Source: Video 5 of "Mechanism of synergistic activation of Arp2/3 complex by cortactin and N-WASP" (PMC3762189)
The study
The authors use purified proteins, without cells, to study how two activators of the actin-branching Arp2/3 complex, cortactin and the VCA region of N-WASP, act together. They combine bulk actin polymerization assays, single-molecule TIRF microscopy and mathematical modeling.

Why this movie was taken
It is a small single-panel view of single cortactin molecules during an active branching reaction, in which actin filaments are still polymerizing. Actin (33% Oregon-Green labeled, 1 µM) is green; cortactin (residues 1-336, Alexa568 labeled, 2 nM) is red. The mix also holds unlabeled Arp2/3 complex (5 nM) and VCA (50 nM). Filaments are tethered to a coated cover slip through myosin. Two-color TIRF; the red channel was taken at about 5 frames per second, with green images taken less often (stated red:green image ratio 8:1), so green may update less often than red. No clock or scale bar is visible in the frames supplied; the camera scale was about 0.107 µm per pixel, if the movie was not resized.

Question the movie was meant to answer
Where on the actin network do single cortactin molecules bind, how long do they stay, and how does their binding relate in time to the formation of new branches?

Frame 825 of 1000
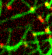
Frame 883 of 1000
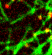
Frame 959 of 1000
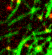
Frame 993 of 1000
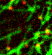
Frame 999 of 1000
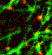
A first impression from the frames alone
A cortactin appears to stay at the very end of a filament, moving with it. Seen: from about frame 742-770 to the end, a cortactin lies at or next to the visible end of a short filament in most sampled frames and shifts with it. Established: side-bound cortactin should be left behind as a barbed end grows past it. Inference: if this is one persistent site, the end is probably not a freely growing barbed end. It could be a pointed end still capped by Arp2/3 with cortactin, as after debranching or nucleation without a mother, or a daughter whose mother is bleached. The notes only describe it as riding on moving actin. Continuity of a single molecule is not proven.

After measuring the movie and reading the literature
Cortactin rides the non-growing end of a filament
In one filament in one recording, a cortactin spot stayed for at least 260 frames at an end that did not measurably grow while the opposite end did, so it probably marks the slow (pointed) end; a similar spot in a movie without Arp2/3 complex means no Arp2/3 cap need be invoked.

This is one filament in one recording. Whether Arp2/3 sits at the end cannot be tested, because it is unlabeled, and the control without Arp2/3 came out against needing it.

The reader saw a cortactin that stays at the end of a short filament and moves with it. That is real. The spot is present in 131 of 131 decoded frames from 739 to 999. It swings over about 80 degrees at a radius of 7.08 +/- 0.14 px (annulus search); a tracker without the annulus agrees, 7.0-7.1 px, apart from a jump to a neighbor at 789-791. A rigid filament pivoting about one tether would do this. In a frame rotating with the filament, median actin stops at the spot with only background beyond, so no dim mother is visible. Radial drift is 0.04 px per 100 frames; one growing branch in the movie adds about 9 px.

The other end lies outside the Video 5 crop, but Video 4 is the same recording with a wider view. There the opposite end moves from about 0 px past the tether at frame 665 to 2.6 px by 721-737 and 4-4.5 px by 753-761. The cortactin end is therefore probably the pointed end, which supports the reader's first inference. Against this, the far end gains nothing between 721 and 737 and grows at half the branch-tip rate, and before 713 the cortactin-side radius varied, mostly 5.4-7 px. The filament appears abruptly near frame 625. Landing, local nucleation or early detachment could explain that.

The second inference, an Arp2/3-capped pointed end, is not shown. For it, the spot stays at least 260 frames, much longer than the 8 s mean for side binding in this reaction. Against it, in Video 2, without Arp2/3, 1 of 4 long tracks sits at a non-growing end for about 123 frames, and Fig 6C side lifetimes reach about 125 s. Ordinary side binding near the pointed end explains both cases with fewer assumptions.

The passages and figures I read (Figs 6 and 8) have no filament-end class. The nearest paper opened reports cortactin stabilizing SPIN90-Arp2/3 at pointed ends; cortactin also binds the daughter filament. Debranching work finds that Arp2/3 usually stays with the mother, which argues against a daughter carrying it. What remains new is one labeled example with an untested cause. Labeled Arp2/3 would decide it.

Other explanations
1. Cortactin tracking a growing barbed end: about 3%. The spot-bearing end gains <0.2 px over about 200 frames where the measured tip would gain about 19 px.
2. Stalled or capped barbed end: about 5%. No capper is listed in the mix and the far end grows, but that growth trace is short, slow and crowded.
3. Branch junction on a bleached or out-of-plane mother: about 7%. Background beyond the spot and a swinging stub from about 633-641 argue against it. A mother above the TIRF depth is not excluded.
4. Debranching at about 765 from the overlapping long filament: looked plausible in Video 5. In Video 4 the stub is already present by 633-641 and the long filament comes from another cluster, so a passing overlap is more likely. Detachment from the neighboring mother near 625 is still possible, as is landing from solution; red spots nearby at 619-623 fit landing but their identity is not proven.
5. Surface-stuck dye: <1%; it swings with the filament.
6. Several molecules exchanging at one site: not excluded, since the display is saturated and frames were decoded every second one; the unbroken signal after 739 makes it less likely.

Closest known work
Nearest: PMC10152144 (Cao 2023, passages opened). Cortactin stabilizes branches and SPIN90-Arp2/3 at pointed ends of linear filaments. Same: cortactin acts at an Arp2/3 pointed end without a mother. Differs: SPIN90, a detachment assay; the passages read do not show labeled cortactin at the end. What is left as new is one example of a labeled cortactin spot staying at an apparent pointed end in a VCA reaction, with Arp2/3 presence unknown.
PMC11102864 (passages opened): cryo-EM puts cortactin on Arp3 and the daughter filament, so it could leave with a daughter; intact branches only.
PMC10816697 (passages opened): Arp2/3 stays on the mother in most debranching events, so a released branch's pointed end is unlikely to be capped. This argues against a debranched daughter carrying Arp2/3; cortactin's effect on renucleation was left open there.
PMC6057921 (passages opened): Abp1 binds junctions stably; no match to end-riding.
PMC3762362 (passages opened): its reference list cites Mullins 1998 on Arp2/3 pointed-end capping (title only).
PMC10613254 and PMC10903444: search abstracts only, not opened.

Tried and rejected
Debranching at about frame 765, suspected from Video 5, was judged unlikely after Video 4's wider view. Whole-frame template matching failed to place Video 5 in Video 4 because the crop extends below Video 4's lower edge; its top 24 rows match at 0.96. The per-update green-end fit (median end -0.5 px from red, scattered from -2 to +0.5) was noisy where filaments cross, so the rod-frame median was preferred. An automatic contiguous-run rod length jumped onto neighbors and was discarded. The unconstrained tracker jumped at 789-791. Intensity steps were not used because of saturation.

